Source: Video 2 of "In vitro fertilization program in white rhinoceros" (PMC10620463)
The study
The authors collect immature oocytes from hormonally stimulated southern (SWR) and northern (NWR) white rhinoceros females by ultrasound-guided ovum pick-up, mature them in vitro, inject each mature oocyte with a single sperm (piezo-ICSI), and culture and monitor them. They examine how donor and procedural factors relate to the outcome.

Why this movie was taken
It documents one NWR oocyte in culture after sperm injection; Video 1 is the SWR counterpart. By the methods, oocytes injected with NWR sperm were also electrically activated within 1 h of injection. Culture was at 37.5 °C, 5% CO2 and 5% O2 in a GERI time-lapse incubator. Single greyscale view, with no fluorescent marker described. Images were taken every 5 min on 11 focal planes; which plane is shown, the start time after injection and the total duration are not stated. Half of the medium was changed on day 4 and then every 48 h. No scale bar or clock. The frames carry no label, so the identification rests on the file number and caption.

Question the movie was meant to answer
What happens to an injected NWR oocyte during culture, and how does its appearance change over time?

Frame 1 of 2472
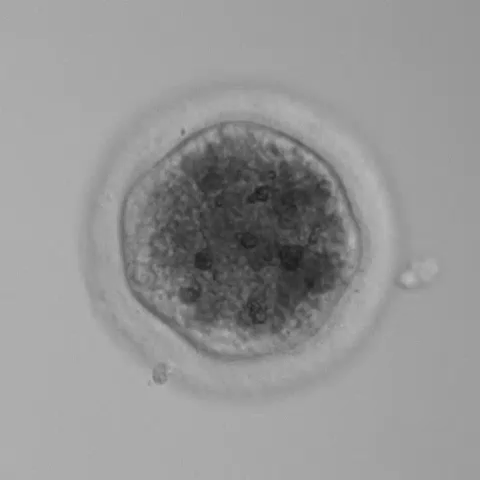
The system is a single northern white rhinoceros oocyte, injected with one sperm and now relying on its own stores. The thick, pale zona pellucida surrounds it, and the small bodies stuck outside are probably leftover cumulus cells. The ooplasm is dark and clumped, most likely because lipid droplets and organelles scatter light, as in horse oocytes, with several denser inclusions.

In other mammals, sperm PLCζ triggers calcium oscillations that release the egg from metaphase II. It extrudes a second polar body, forms two pronuclei and cleaves, running on maternal mRNA and protein until the embryonic genome takes over. Here the electrical pulse was meant to reinforce that calcium signal, since injection bypasses normal sperm–egg fusion. The culture tests whether this egg completes these steps, arrests or degenerates.

At present it is one undivided cell with an intact, slightly angular outline that nearly fills the zona. The dark material is gathered centrally and to one side, leaving a paler rim that could be organelle-poor cortex or, in places, narrow perivitelline space. I can identify neither a polar body nor pronuclei, but such dense cytoplasm could hide pronuclei and this is one focal plane. Fertilization therefore cannot be judged yet, and the clumping alone does not show that the egg is failing.

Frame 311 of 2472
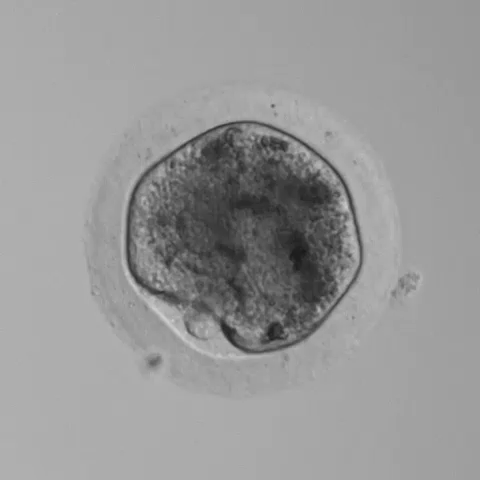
The egg is now drawing in sharply on one side, probably the start of first cleavage. A deep notch with a dark fold of membrane has opened beside a small, clear rounded body in the perivitelline space, while the opposite cortex still presses against the zona. That body lies in a narrow pocket seen early in the interval, and it is probably a polar body. I cannot tell first from second, so it supports maturity but does not prove activation.

Before this, the cytoplasm reorganised: dense inclusions moved outward to the cortex, and a smoother, paler central region formed between dark patches. It could be where pronuclei or a spindle excluded organelles, but no nuclear outline is visible. The indentation came late and fairly quickly, after a long quiet phase. In other mammals, an actomyosin ring often cuts in first near the polar body, which fits. Local contraction or early fragmentation remains possible, because the furrow has not yet crossed the egg.

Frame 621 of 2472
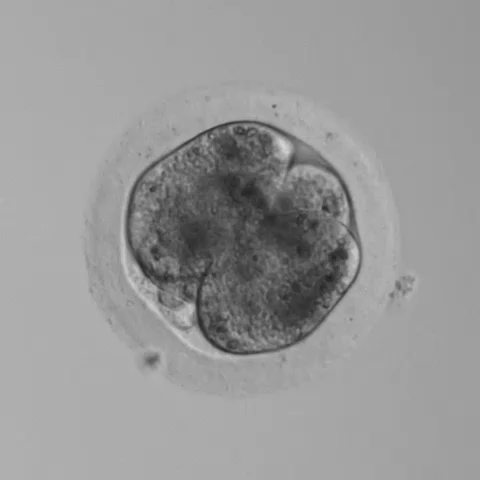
The egg has most likely divided twice, giving about four unequal blastomeres, which supports the earlier reading of the notch as a cleavage furrow. The notch beside the probable polar body became a cleft, and an indentation formed on the opposite side within about 20 frames. The two lie on one line, so they are probably the two ends of the first furrow, parting an upper-left from a lower-right cell. This two-cell stage lasted about 12 h at 5 min per frame.

The lower-right cell then divided abruptly, within about 25 min, into a small upper and a larger lower cell. Roughly 100 min later the left cell lost its smooth edge, turned lumpy and drew back from the zona. It then rounded up with a boundary across its lower part, so it probably divided too, leaving one daughter partly hidden beneath. Two separate rounds make a direct split of the egg into three unlikely; horse embryos often cleave that irregularly (PMC13244186). Actomyosin rings probably partition the stored cytoplasm, since the group still fills the same space without obvious growth.

Dark organelle- or lipid-rich material now lies in patches within the lobes, as expected if it is shared out at division. Several small bodies crowd the polar-body pocket, suggesting some fragmentation. No nuclei are discernible, so chromosome segregation is unproven. Cleavage also does not prove fertilization, since electrical activation could start it parthenogenetically.

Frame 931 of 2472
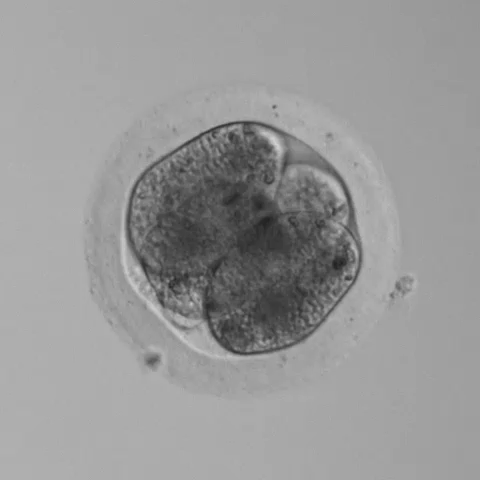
The embryo appears to have spent this whole interval, about 26 h at 5 min per frame, between divisions. The blastomeres kept their outlines while dark lipid- or organelle-rich patches shifted and gathered inside them. This fits internal reorganisation, probably by microtubules and motors, and shows the cytoplasm was still mobile. In other mammals an early cycle lengthens as the embryo starts transcribing its own genes; such a pause is possible here, but nothing in the frames reports it.

The boundaries between cells became easier to see. The cleft between the upper blastomere and its small neighbour widened slightly, and the edge of the large lower blastomere gradually stood out through the embryo's centre. The arc across the lower part of the large left blastomere was already there when the interval began. In the pocket below it, separate small bodies gave way over many hours to a larger, granular, cell-like mass. The hidden lower-left daughter is probably bulging out from beneath the left cell, although fragments merging or swelling could look similar. Nothing changed as abruptly as in the earlier divisions, so a new cleavage is unlikely, and the count probably stays near four.

No nuclei are discernible, so slow but normal cycling cannot be separated from a cycle delayed by faulty chromosome segregation.

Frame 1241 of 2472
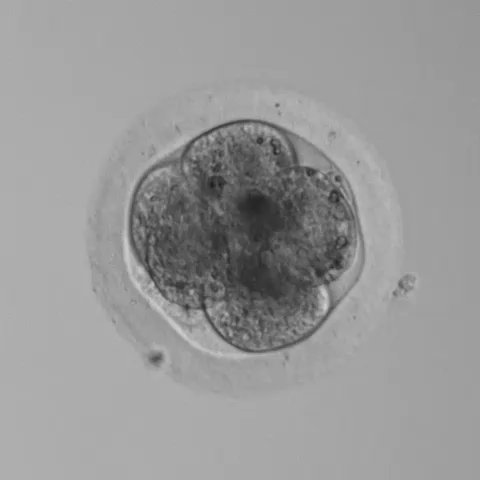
The embryo has completed another round of cleavage, with its two large blastomeres dividing one after the other. The lower blastomere furrowed first, separating a right-hand cell from a bottom one within about 50 min at 5 min per frame. The upper-left blastomere followed about two hours later, its smooth outer edge notching into left and top cells. Such asynchrony is common in mammalian embryos. About two days separate this round from the previous one, so the cells cycled slowly before dividing close together.

Afterwards the new cells kept their positions and dark lipid- or organelle-rich material gathered toward the centre, where they meet. Their separate, rounded outlines show no compaction.

At least five main blastomeres are now distinct: top, left, right, bottom and a lower-left cell. The lower-left cell's own outline became clear in the polar-body pocket before this round began, and it stayed visible through both divisions. This supports a real cell there rather than merged fragments. The earlier small upper-right blastomere is no longer separately visible: the new right-hand cell occupies its place, so it may be hidden or, less likely, fused. Nuclei remain undetectable, leaving ploidy and sperm contribution open.

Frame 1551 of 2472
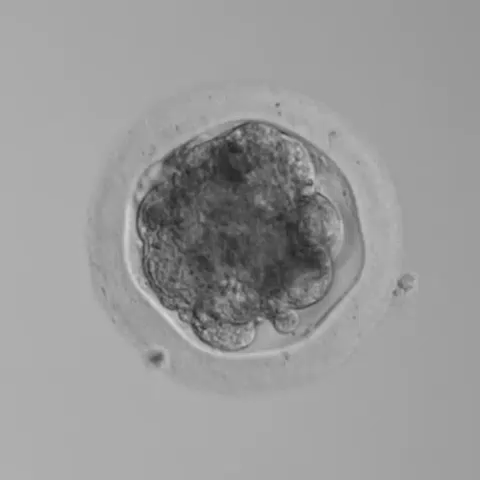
The embryo cleaved repeatedly into many smaller blastomeres, and by the end it may be starting to compact into a morula. Division came first: the four large cells gave way to smaller lobes, starting at the lower side, while cells near the top split later, so the cycles remained asynchronous. Dark lipid- or organelle-rich material was distributed unevenly among them.

Later, the lower lobes lost their smooth outlines and became a granular, finely scalloped margin. Now the cell mass has drawn away from the right-hand zona, and boundaries through its interior are hard to follow. In other mammals, E-cadherin adhesion and cortical actomyosin tension pull blastomeres together this way. Here compaction would be only partial, because several cells at the right and bottom still bulge.

The small rounded bodies at the lower edge could be excluded cells or fragments. Fragmentation or degeneration could also explain the rough margin, and overlapping cells alone could obscure boundaries. Continued cleavage shows sustained activity, but neither sperm contribution nor normal ploidy.

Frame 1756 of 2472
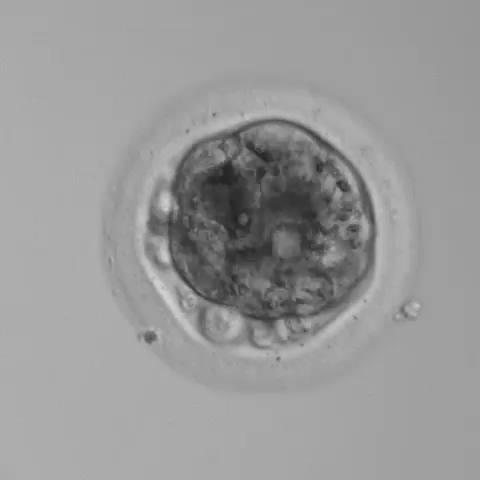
The embryo has compacted into a tight morula and may now be starting to form a blastocyst. The bulging right-hand cells flattened into the mass first, then the whole margin became one smooth, rounded contour pulled away from the left zona. This supports the earlier compaction reading and makes degeneration a weaker explanation for the rough margin. Several rounded bodies stayed outside along the left and lower sides, probably excluded blastomeres or fragments.

Later, shallow lobes reappeared, especially at the top, and the mass enlarged modestly, again pressing against the zona above and to the right. Its interior became patchier, with paler areas between dark lipid-rich material and a small clear vesicle. In other mammals, outer cells seal with tight junctions and pump sodium inward, drawing in water to form the blastocoel. That may be starting here, but I see no definite cavity or distinct trophectoderm. Partial decompaction, intracellular vacuoles or a focus shift could also contribute.

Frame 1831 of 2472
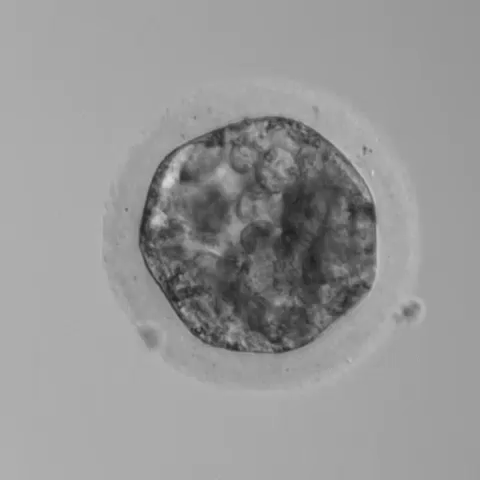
The embryo is now cavitating and has most likely become an early blastocyst, which strengthens my tentative reading in the last note. Cell boundaries first became more distinct in the upper left; then a smooth, paler space opened there behind a curved cell edge and widened quickly. The small clear vesicle stayed separate for a while, so it was probably not the cavity's origin. In other mammals, Na⁺/K⁺-ATPase in the outer cells drives water inward while tight junctions prevent leakage; the same pumping probably enlarges this space.

As it grew, the embryo spread left and downward, squeezing the excluded bodies until no clear perivitelline gap remained. The zona is still thick, so the embryo has filled its existing space rather than obviously stretching it.

Rounded, cell-like bodies now border or overlie the cavity, though a focus shift probably helped reveal them. The dense right-hand region could include inner cell mass, but overlapping lipid-rich cells would look similar. Parthenotes can cavitate too, so sperm contribution remains unproven.

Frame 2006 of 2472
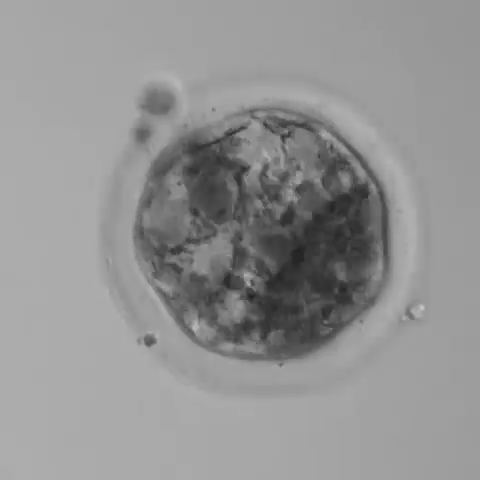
The blastocyst has begun to pulse: it shrank and refilled about five times in this interval, roughly 2-4.5 h apart at 5 min per frame. Each contraction cost it about 5-13% of its width. Dense, lipid-rich cells crowded into the pale cavity, and shallow gaps opened beside the left and lower zona before it filled the space again. Pale space last returned on the left and spread upward, leaving a dense mass at the lower right. In other mammals, fluid escapes when trophectoderm junctions briefly open, and Na⁺/K⁺-ATPase pumping refills the cavity once they reseal. Focal plane shifts alter the interior, but gaps opened between frames of similar focus. The later refills reached slightly larger widths, suggesting growing outward pressure. The dense mass may include inner cell mass, although no discrete cluster is clear.

A pale, rounded body also appeared abruptly at the upper-left zona, within about 25 min, just as the embryo reached its first peak width and before its first contraction. Two pale bodies then lay there, and later a dark, rounded one farther out with a smaller one beneath. Cells or fragments may be squeezing through the piezo hole: rhinoceros injection cuts the zona (PMC6031672), and human trophectoderm herniates through drilled openings (PMC13025827). The site lies about a quarter-turn from the polar-body pocket, where standard injection would pierce. I see no continuous channel, so attached debris remains possible, and this is not yet hatching.

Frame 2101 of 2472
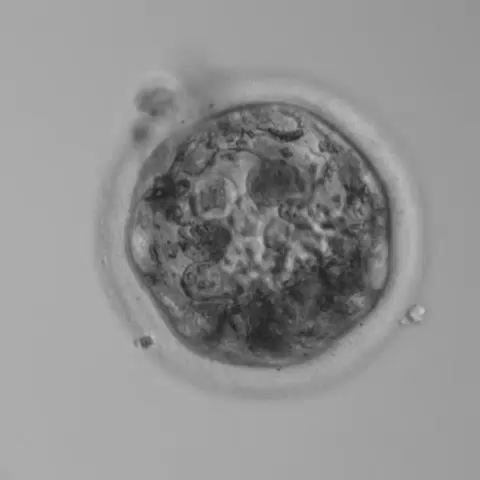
The blastocyst has gone through a slower contraction and then refilled further than before. Over several hours, dense lipid-rich cells spread back across the pale space and the embryo lost about 7% of its width, opening a thin gap on the left. Pale space then reopened quickly above these cells, and within about 2 h the embryo widened by roughly an eighth, leaving the dark material as a broad crescent along the lower side. A second, brief shrinkage of about 5% followed and was mostly recovered within half an hour. The embryo ended wider and its zona slightly thinner, which fits continued fluid pumping against a resisting coat, although focus shifts also alter the interior.

Several rounded bodies now stand out in or over the cavity, including one smooth, dark body that persisted through the refilling. They could be trophectoderm cells seen face-on, or cells shed inward. The dense crescent could hold inner cell mass, but I see no compact cluster.

The bodies outside the upper-left zona persist without clear growth, and a blurred shadow has appeared beside them late. Further extrusion is possible, but out-of-focus debris would look similar, and the embryo has not hatched.

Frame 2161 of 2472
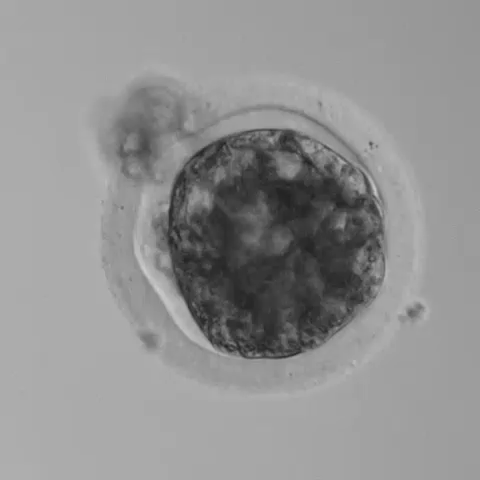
The blastocyst has now collapsed abruptly. It first went through another mild contraction, with its pale space filling and a narrow gap opening on the left, then re-expanded until it again filled the zona. Only in the last part of the interval did the whole embryo shrink away from the zona at the top and left into a dense, dark mass. In other mammals, this happens when trophectoderm junctions open, blastocoel fluid escapes and cortical actomyosin pulls the cells inward; lipid-rich cells packed together would then darken the interior.

The vacated zona stays wide, keeping the shape of the expanded embryo, so it did not recoil at once. Small bodies in the left gap are probably the excluded cells or fragments pinned there earlier.

The mass outside the upper-left zona looks much larger after the collapse, and the inner zona outline fades beside it. This strengthens the case for extrusion through a zona breach, perhaps the injection hole, although a focus shift also exposes more of it. The smooth margin argues against wholesale disintegration, but viability depends on whether it refills.

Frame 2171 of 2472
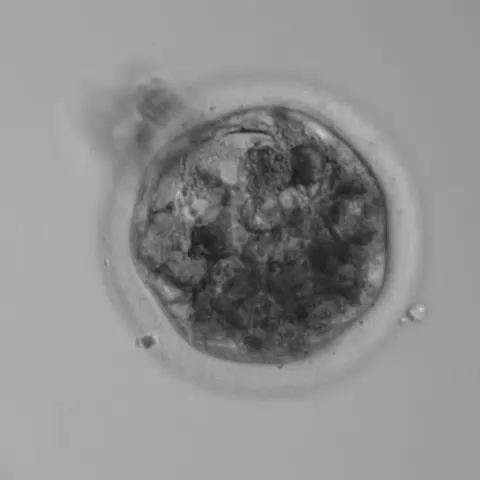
The blastocyst has refilled quickly after its collapse, so its outer epithelium is probably still alive and able to reseal. The embryo widened first toward the top and left, leaving only a thin gap on the left, then pressed against the zona all round. The first step came at similar focus, so the expansion is real. Underneath, Na⁺/K⁺-ATPase is probably drawing water back into the cavity while relaxing actomyosin lets the cells spread again, as in other mammals.

As the cavity reopened, a thin layer of cells arched over the upper pale space, the clearest sign so far of a trophectoderm. Two dark, rounded bodies beneath it persisted through a later focus shift; they may be cells shed inward or dense wall cells. Dense material still occupies the lower part, without a distinct inner cell mass.

The mass outside the zona now looks smaller and blurred, mainly from that focus shift. Its earlier apparent enlargement is therefore weaker evidence for extrusion than I suggested, and the embryo has not hatched.

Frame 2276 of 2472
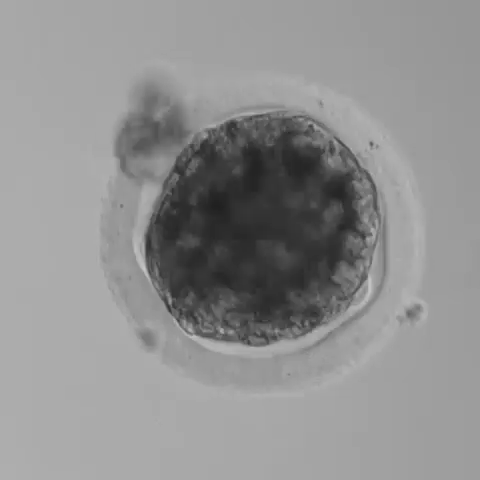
The blastocyst is now pulsing more quickly: it contracted and refilled at least four times and has shrunk again, so its outer epithelium is still leaking and resealing. If each frame is one 5-min image, contractions came about 75-150 min apart, faster than the first pulses, and each took roughly a tenth of its width. Fluid loss with actomyosin contraction, then Na⁺/K⁺-ATPase-driven refilling, probably continues underneath. Horse embryos also pulse at the blastocyst stage (PMC13244186). The present contraction leaves a gap on the left and below, within a zona that keeps the expanded shape.

During one mid-interval contraction, cells on the upper left bulged into a row of lobes with a pale boundary beneath, as expected when a stretched trophectoderm shortens and thickens. A finely granular outer layer now surrounds a dark core, helped by a more equatorial focus.

The pale cavity reopened at the early refills but was hardly visible at the later ones, even though the embryo filled the zona. Overlapping lipid-rich cells may hide it, or shed cells may occupy it; inner cell mass remains undefined. The outer mass appears to reach into the zona wall, favouring extrusion through a breach, but it could overlie it. The embryo has not hatched.

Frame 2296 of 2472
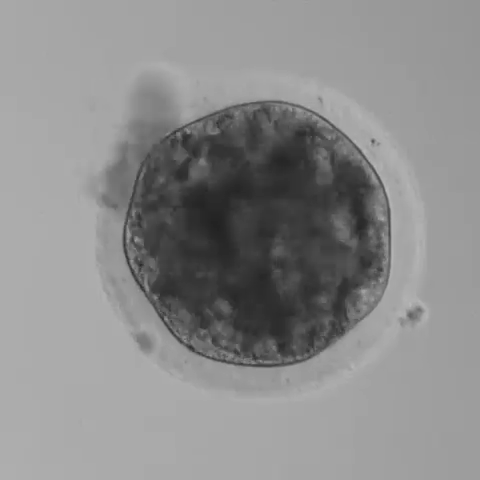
The blastocyst keeps pulsing: it re-expanded, contracted mildly, then swelled back to about the width of its earlier peaks. The first refill took at most three frames, and the next contraction came soon after, opening shallow gaps at the upper left and along the right. At 5 min per frame these contractions are about 75 min apart, at the quick end of the recent range. Such fast recovery suggests that actomyosin relaxation and cell spreading assist Na⁺/K⁺-ATPase-driven water entry.

The embryo now presses a smooth, taut outline against a zona that is thinner than during the contraction. Its granular rim is narrower in places, as expected when trophectoderm is stretched, yet the interior remains dark, without a clear cavity or inner cell mass. Dense overlying cells may hide the fluid.

The outer mass now spreads farther along the zona, at blurred focus. Pressure may be forcing material through a breach, but no channel is visible, and the embryo has not hatched.

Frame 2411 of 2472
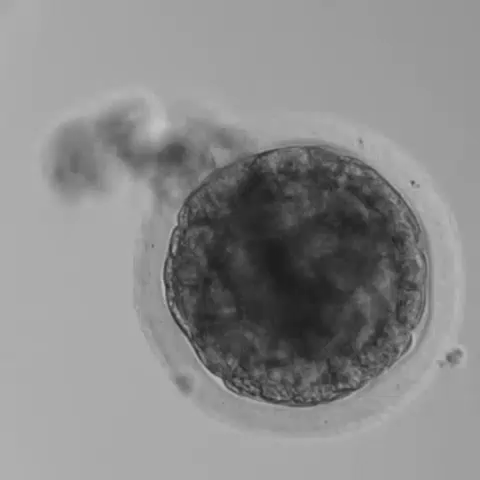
The blastocyst kept pulsing and expanding while material beside its zona formed a much longer outgrowth, probably cells squeezed through a breach. It contracted about five times, some 75-150 min apart at 5 min per frame. Each time it lost 6-12% of its width, then pressed tautly on a thinned zona again. Peaks soon settled near one width, larger than any before, so it was expanding overall while its epithelium still leaked and presumably contracted through actomyosin. The present contraction has opened shallow gaps left, right and below.

The outer mass showed a rounded, clear-edged, cell-like body. Then, within about 25 min, it reached out from the zona as a curved, lobed strand. This jump came as the embryo refilled after one of its stronger contractions; the strand lengthened little at later refills. When the embryo shifted in the dish, the strand moved with it, so it is attached rather than loose. This strengthens the extrusion reading, perhaps driven by blastocoel pressure at the injection hole, though an existing mass may have unfolded, and blurred focus hides any channel. The main embryo remains inside, so this is at most herniation or the start of hatching.

The granular, many-celled rim became clearer, consistent with trophectoderm, but the dark interior still hides the cavity and any inner cell mass.

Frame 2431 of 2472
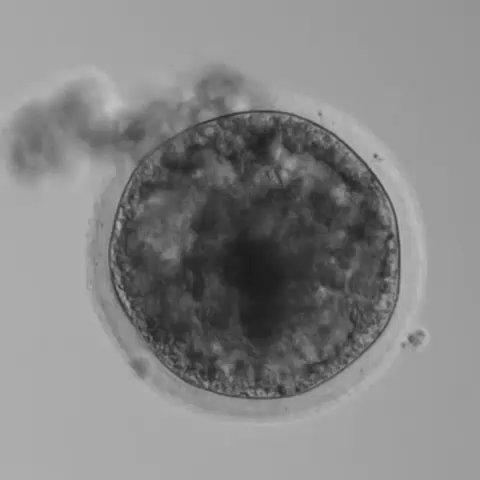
The blastocyst has refilled again and stretched its zona, so its epithelium can still reseal after contraction. Most of the rebound came within the first three frames (about 15 min at 5 min per frame), closing the gaps and smoothing the folded rim. Slower swelling followed, then a plateau. The embryo ended about a tenth wider, or roughly a third larger in volume if spherical. The fast phase probably combines actomyosin relaxation with water entry; Na⁺/K⁺-ATPase pumping against the zona may set the slower phase.

The granular trophectoderm-like rim is now thinner and pressed against a thinner zona, as expected under tension. Paler patches have opened around a dark core, perhaps fluid seen through overlying cells, but inner cell mass remains undefined.

Outside, a rounded lobe stood out at the strand's base during the rapid refill, and later material extended along the top of the zona. This timing fits pressure-driven extrusion, although blurred focus or tilting could contribute. The main embryo has not hatched.

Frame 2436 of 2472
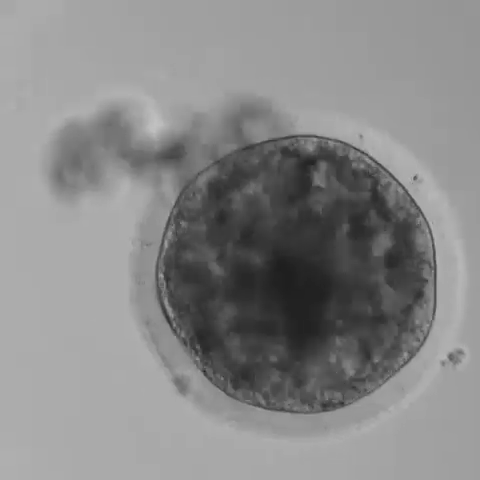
The blastocyst has eased slightly, so its epithelium has probably let out a little fluid without collapsing. Within about three frames (15 min at 5 min per frame) the embryo moved in the dish and narrowed by roughly 3–4%, about a tenth of its volume if spherical. No clear gap opened: the zona thickened a little as it followed the embryo inward, unlike the wide space left by the earlier collapse. This suggests elastic recoil of the coat as pressure fell slightly. A brief junctional leak, mild actomyosin contraction, or both could explain it, though a focus change may exaggerate it.

The paler patches around the dark core have dimmed, especially on the left, as expected if lipid-rich cells crowded together, although focus could do the same. Inner cell mass remains undefined.

The outer strand moved with the embryo, confirming attachment, but did not clearly lengthen. That fits lower pressure, without proving it drives extrusion, and the main embryo has not hatched.

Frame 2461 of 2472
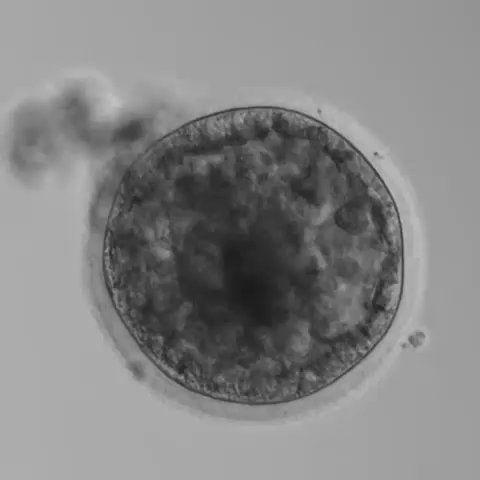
The blastocyst let out a little more fluid, then refilled and stretched its zona again, so its epithelium still reseals after each leak. Within four frames (20 min at 5 min per frame), its rim became scalloped and shallow gaps opened at the upper right and lower left. The gaps had closed four frames later. Swelling then paused before resuming more strongly, leaving the embryo 7–8% wider than at the start, roughly a quarter larger in volume if spherical. Quick gap closure fits actomyosin relaxation and cell spreading; the later swelling fits Na⁺/K⁺-ATPase-driven water entry, which thinned the zona as its inner wall was pushed outward.

A continuous, many-celled rim, probably trophectoderm, now borders a larger pale area on the right containing rounded bodies, perhaps blastocoel with shed cells. The dark core could include inner cell mass, but focus changes prevent certainty.

The outer strand did not lengthen despite this expansion, and material along the zona's top faded, perhaps through tilting. This weakens my suggestion that each refill drives extrusion. The main embryo has not hatched.

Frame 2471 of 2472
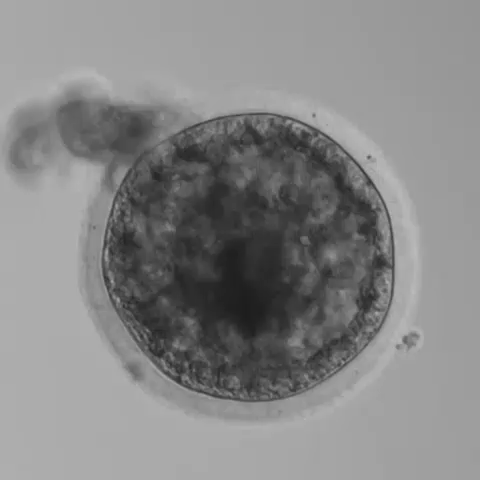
The blastocyst first swelled slightly, then let out some fluid without collapsing. It gained about 2% in width over three frames, then lost about 5% within the next five (25 min at 5 min per frame), roughly a seventh of its volume if spherical, and steadied. No gap opened: the zona's inner wall followed the embryo inward while its outer edge stayed put, so the coat thickened, as in the earlier mild easing. A brief junctional leak, mild actomyosin contraction, or both could explain this, though focus also changed.

At peak expansion, a pale crescent bordered a sharply edged dark mass, probably blastocoel beside packed cells. The crescent then became patchier and the granular trophectoderm-like rim looked thicker. Inner cell mass remains undefined.

Dark material briefly seemed continuous from the embryo into the outer strand, and a clear-edged, cell-like lobe came into focus there, favouring herniation, though overlap remains possible. As the movie closes, the main embryo is an unhatched blastocyst, still adjusting its volume; its appearance cannot establish sperm contribution or ploidy.

